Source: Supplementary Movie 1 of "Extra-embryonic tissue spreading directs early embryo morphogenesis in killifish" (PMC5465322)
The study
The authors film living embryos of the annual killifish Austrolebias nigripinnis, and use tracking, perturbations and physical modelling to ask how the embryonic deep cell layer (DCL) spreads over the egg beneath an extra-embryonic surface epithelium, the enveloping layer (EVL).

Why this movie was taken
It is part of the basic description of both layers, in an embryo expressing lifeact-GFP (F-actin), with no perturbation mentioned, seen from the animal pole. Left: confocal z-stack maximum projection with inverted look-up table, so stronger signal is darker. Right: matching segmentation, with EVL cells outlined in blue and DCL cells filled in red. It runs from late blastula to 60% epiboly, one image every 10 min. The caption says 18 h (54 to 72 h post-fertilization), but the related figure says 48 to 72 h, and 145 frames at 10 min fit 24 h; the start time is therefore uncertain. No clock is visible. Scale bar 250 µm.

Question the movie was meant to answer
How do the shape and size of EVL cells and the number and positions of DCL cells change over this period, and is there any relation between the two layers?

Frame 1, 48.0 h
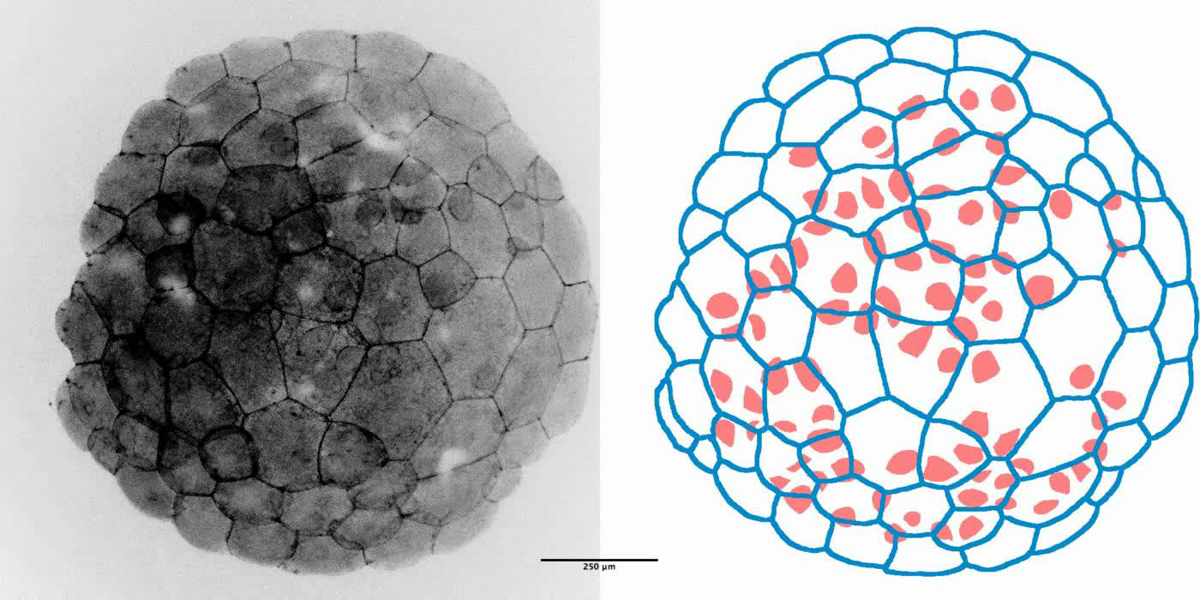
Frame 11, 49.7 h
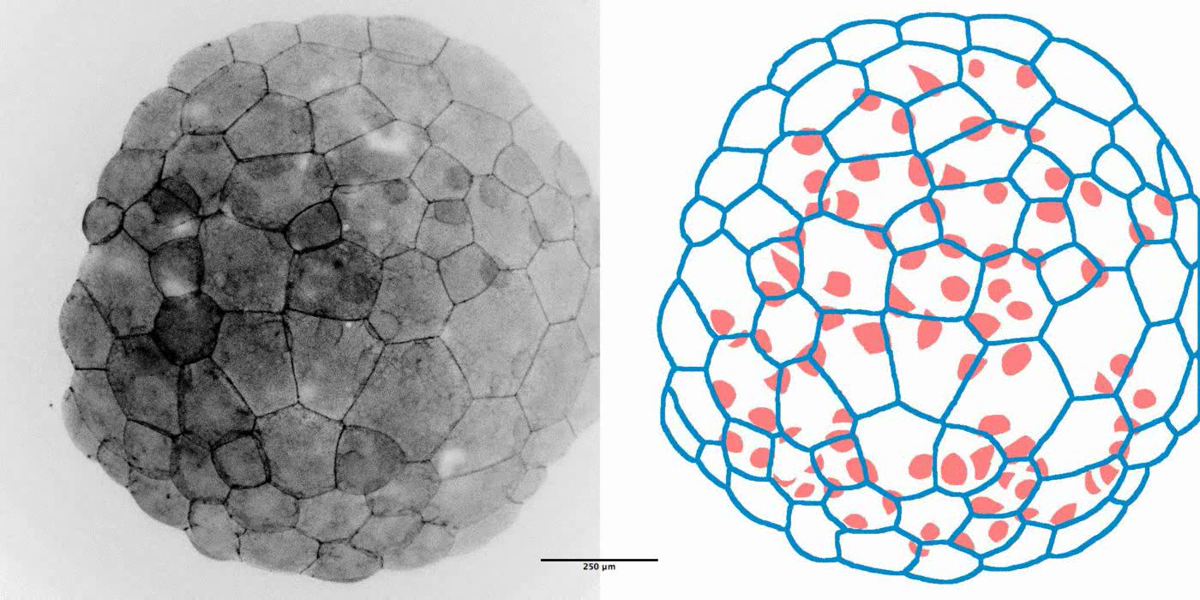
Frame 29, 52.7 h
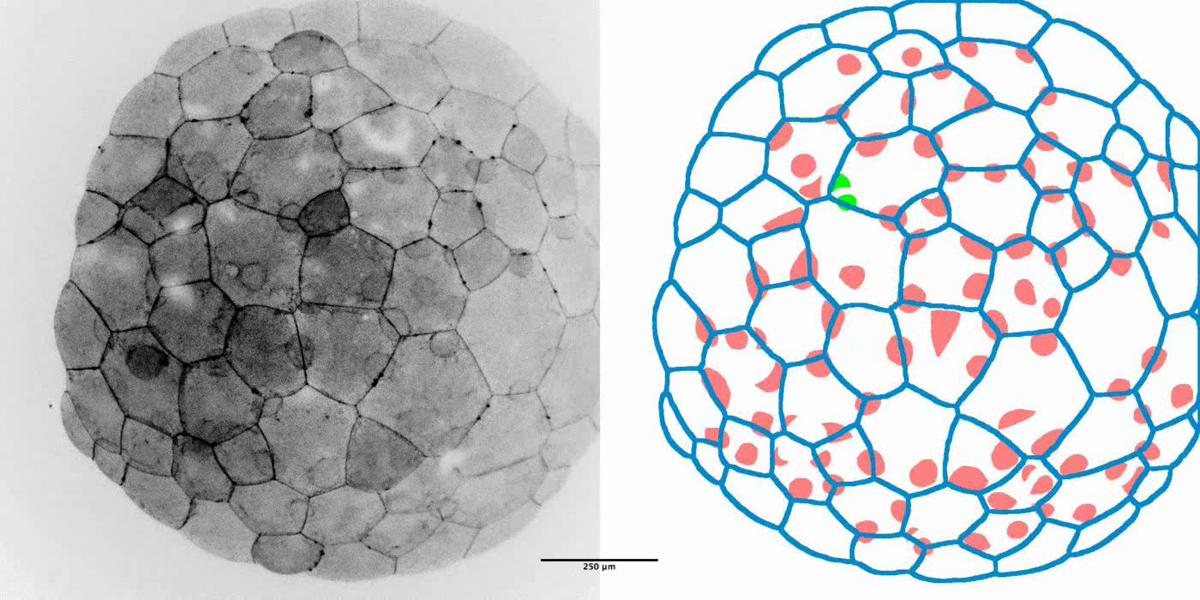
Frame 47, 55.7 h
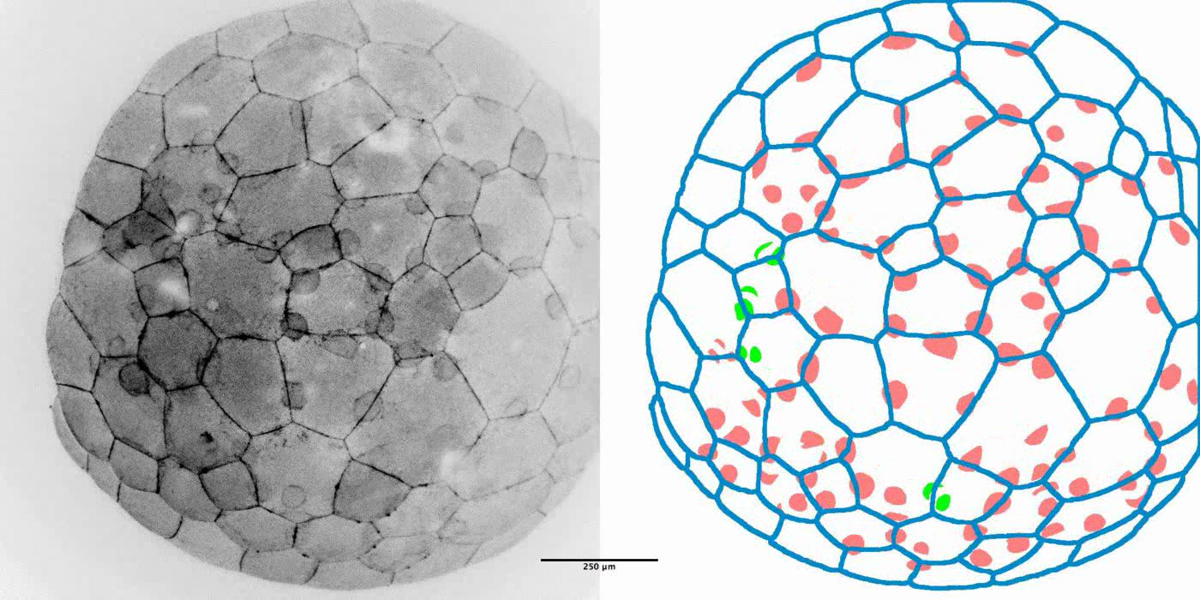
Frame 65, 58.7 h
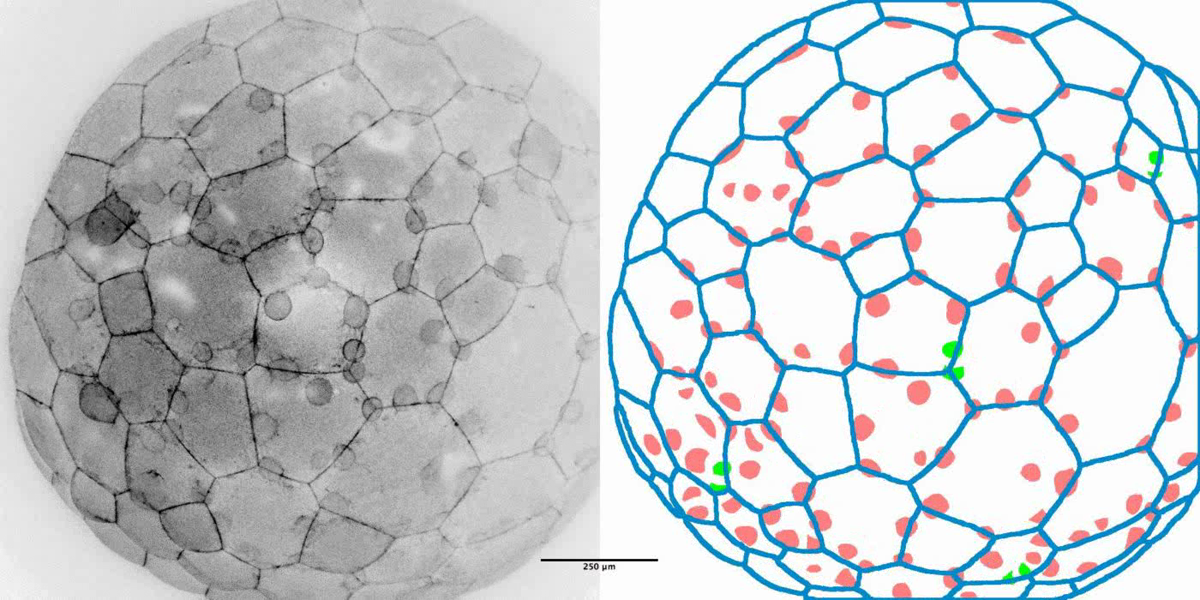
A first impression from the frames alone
Lifeact spot number seems to scale with EVL cell size, as if each cell holds a synchronous, evenly spaced set of nuclei whose number could predict later cell size. Frames: at 50.7 h the large central cell holds about eight or nine evenly spaced spots, while the much smaller quadrilateral holds only about four or five. The hexagonal cell shows about six at 48.7 h. All spots in a cell appear together and are gone 10 min later. The few-spot quadrilateral is still the smallest central cell at 72 h. Inference: the spots may mark mitotic nuclei or spindles in multinucleate cells, spaced at a roughly constant domain, with nuclear content setting cell size and perhaps stretch capacity. A purely cortical actin event is not excluded. The notes link spots to contraction but do not examine number, spacing or later size.

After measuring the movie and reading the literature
Spots in surface cells precede a timed squeeze
In one killifish embryo, thirteen large surface cells each briefly showed a set of actin spots of about nuclear size, and ten of the thirteen squeezed 70 to 80 minutes later; bigger cells tended to hold more spots, but spot number did not predict how much a cell later grew.

The first reader saw brief sets of dark lifeact spots inside single surface cells and proposed that they are nuclei whose number sets cell size and later growth. The deciding test, a DNA or histone channel, does not exist in these movies, so nuclei remain an inference.

The spots are real. Thirteen cells show a set between frames 5 and 35, and one detector finds them at the event and almost nowhere else in the same cells. The large cell at frame 17 holds eight, the quadrilateral three or four. They are 17-21 um wide, and in the two cells I tested they lie 54 um apart, wider than random placement. Nuclei of this size form a regular array in the surface layer of another annual killifish, and actin probes gather in zebrafish nuclei towards prophase, though that signal fades by dome stage. Synchrony is imperfect: in one cell spots appear across two frames, and six of thirteen show an isolated later spot.

The new finding is a link to contraction. Aligned on the spots, cell area slips by about a tenth over 50 minutes, drops to two thirds at 70-80, then recovers; shuffled event times give no dip. The minimum is at 70-80 minutes in ten of thirteen cells. Conversely, ten of eleven spot cells contracted against four of twenty-four without seen spots. The paper links such contractions to failed cytokinesis, so a division that does not cleave the cell is the simplest reading, but cause is untested.

Three results limit it. The second check moved four spot-cell lags to 90-250 minutes. In the e-cad knock-down embryo one spot cell contracted within 10-30 minutes. Movie 7's three contracting cells show no round spot sets in the frames viewed. I therefore do not claim a fixed clock.

Scaling with size is loose: rho about 0.69 with thirteen cells, but without the tiny cell the automatic tests run from p=0.039 to 0.18. Two knock-down cells agree in direction.

The prediction of later size is not supported. Initial area predicts later area; count does not predict growth in eight cells, or in five later on. The small cell was small from the first frame.

Figure 2 and its replicate, Supplementary Figure 2, plot only mean surface-cell area. Nuclear number scaling with cell size after failed cytokinesis is known from zebrafish rab25 mutants. What is left is an unperturbed killifish case and the spot-contraction link in one embryo.

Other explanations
1. Cortical actin patches, with or without nuclei beneath, about 0.15. For: only actin is imaged, in projection. Against: size and spacing like nuclei, though that is indirect.
2. DCL cells or their divisions seen through the EVL, about 0.03. Against: DCL cells are larger, paler and persist between frames.
3. Imaging or compression artefact, below 0.02. Against: sets confined to single cells, different frames, and a second embryo; no duplicated frames.
4. Size trend due mainly to one tiny cell or to easier counting in near, bright cells, about 0.4. For: without it one automatic test gives p=0.18. Against: the other tests stay at p 0.034-0.039.
5. Few-spot cell is small at 72 h because it began small, favoured over nuclear number; only 8 cells.
6. Contraction is a general wave, not tied to spots. Against: permutation and the 4 of 24 control. For: 4 cells contract with no seen spots, which may also be spots missed by 10 min sampling.
7. Two spot rounds, the second 10-30 min before contraction. For: sparse late spots in 6 of 13 cells and two rounds in the large knock-down cell. Not settled.

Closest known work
Nearest, opened at passages: PMC8034978, zebrafish rab25 mutant EVL. Same: failed cytokinesis yields multinucleate, mitotically active EVL cells whose apical area scales with nuclear number (citing Cao 2017); failed multipolar furrows filmed with an F-actin probe. Differs: mutant, nuclei marked, no spot sets or timed contraction.
PMC10214854 (opened): F-actin probes in zebrafish nuclei, utrophin peak at prophase. Differs: fades by dome stage, not a multinucleate EVL.
PMC6842169 (opened): Nothobranchius furzeri EVL nuclei 22-27 um, regular array, 'syncytium'. Differs: later stages, no spots or size scaling.
PMC5465322 (source, opened): contraction at failed cytokinesis, without spots or delay.
PMC4177712 (opened): no keyword match.
PMC6013282 (not opened, search result only): nuclear cycles and cell size in a coenocyte.
Left as new: unperturbed killifish spot sets, spacing in 2 cells, and their link in time to contraction in one embryo.

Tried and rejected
A broad blob detector gave tens of hits per frame and was discarded. The tuned detector finds 1 spot in the dark quadrilateral where 3-4 are seen by eye, and fewer near borders when the mask is eroded. Circle fits failed at frames 131 and 145, so growth was tested only at 91 and 111. Tracks of five spot cells broke before the end (frames 46, 65, 75, 90 and 93), so their fate is not followed. The automatic search in Movie 10 gave scattered hits and late frame jumps and was used only as a guide. My earlier wording of a fixed 70-80 min clock is withdrawn after checks.

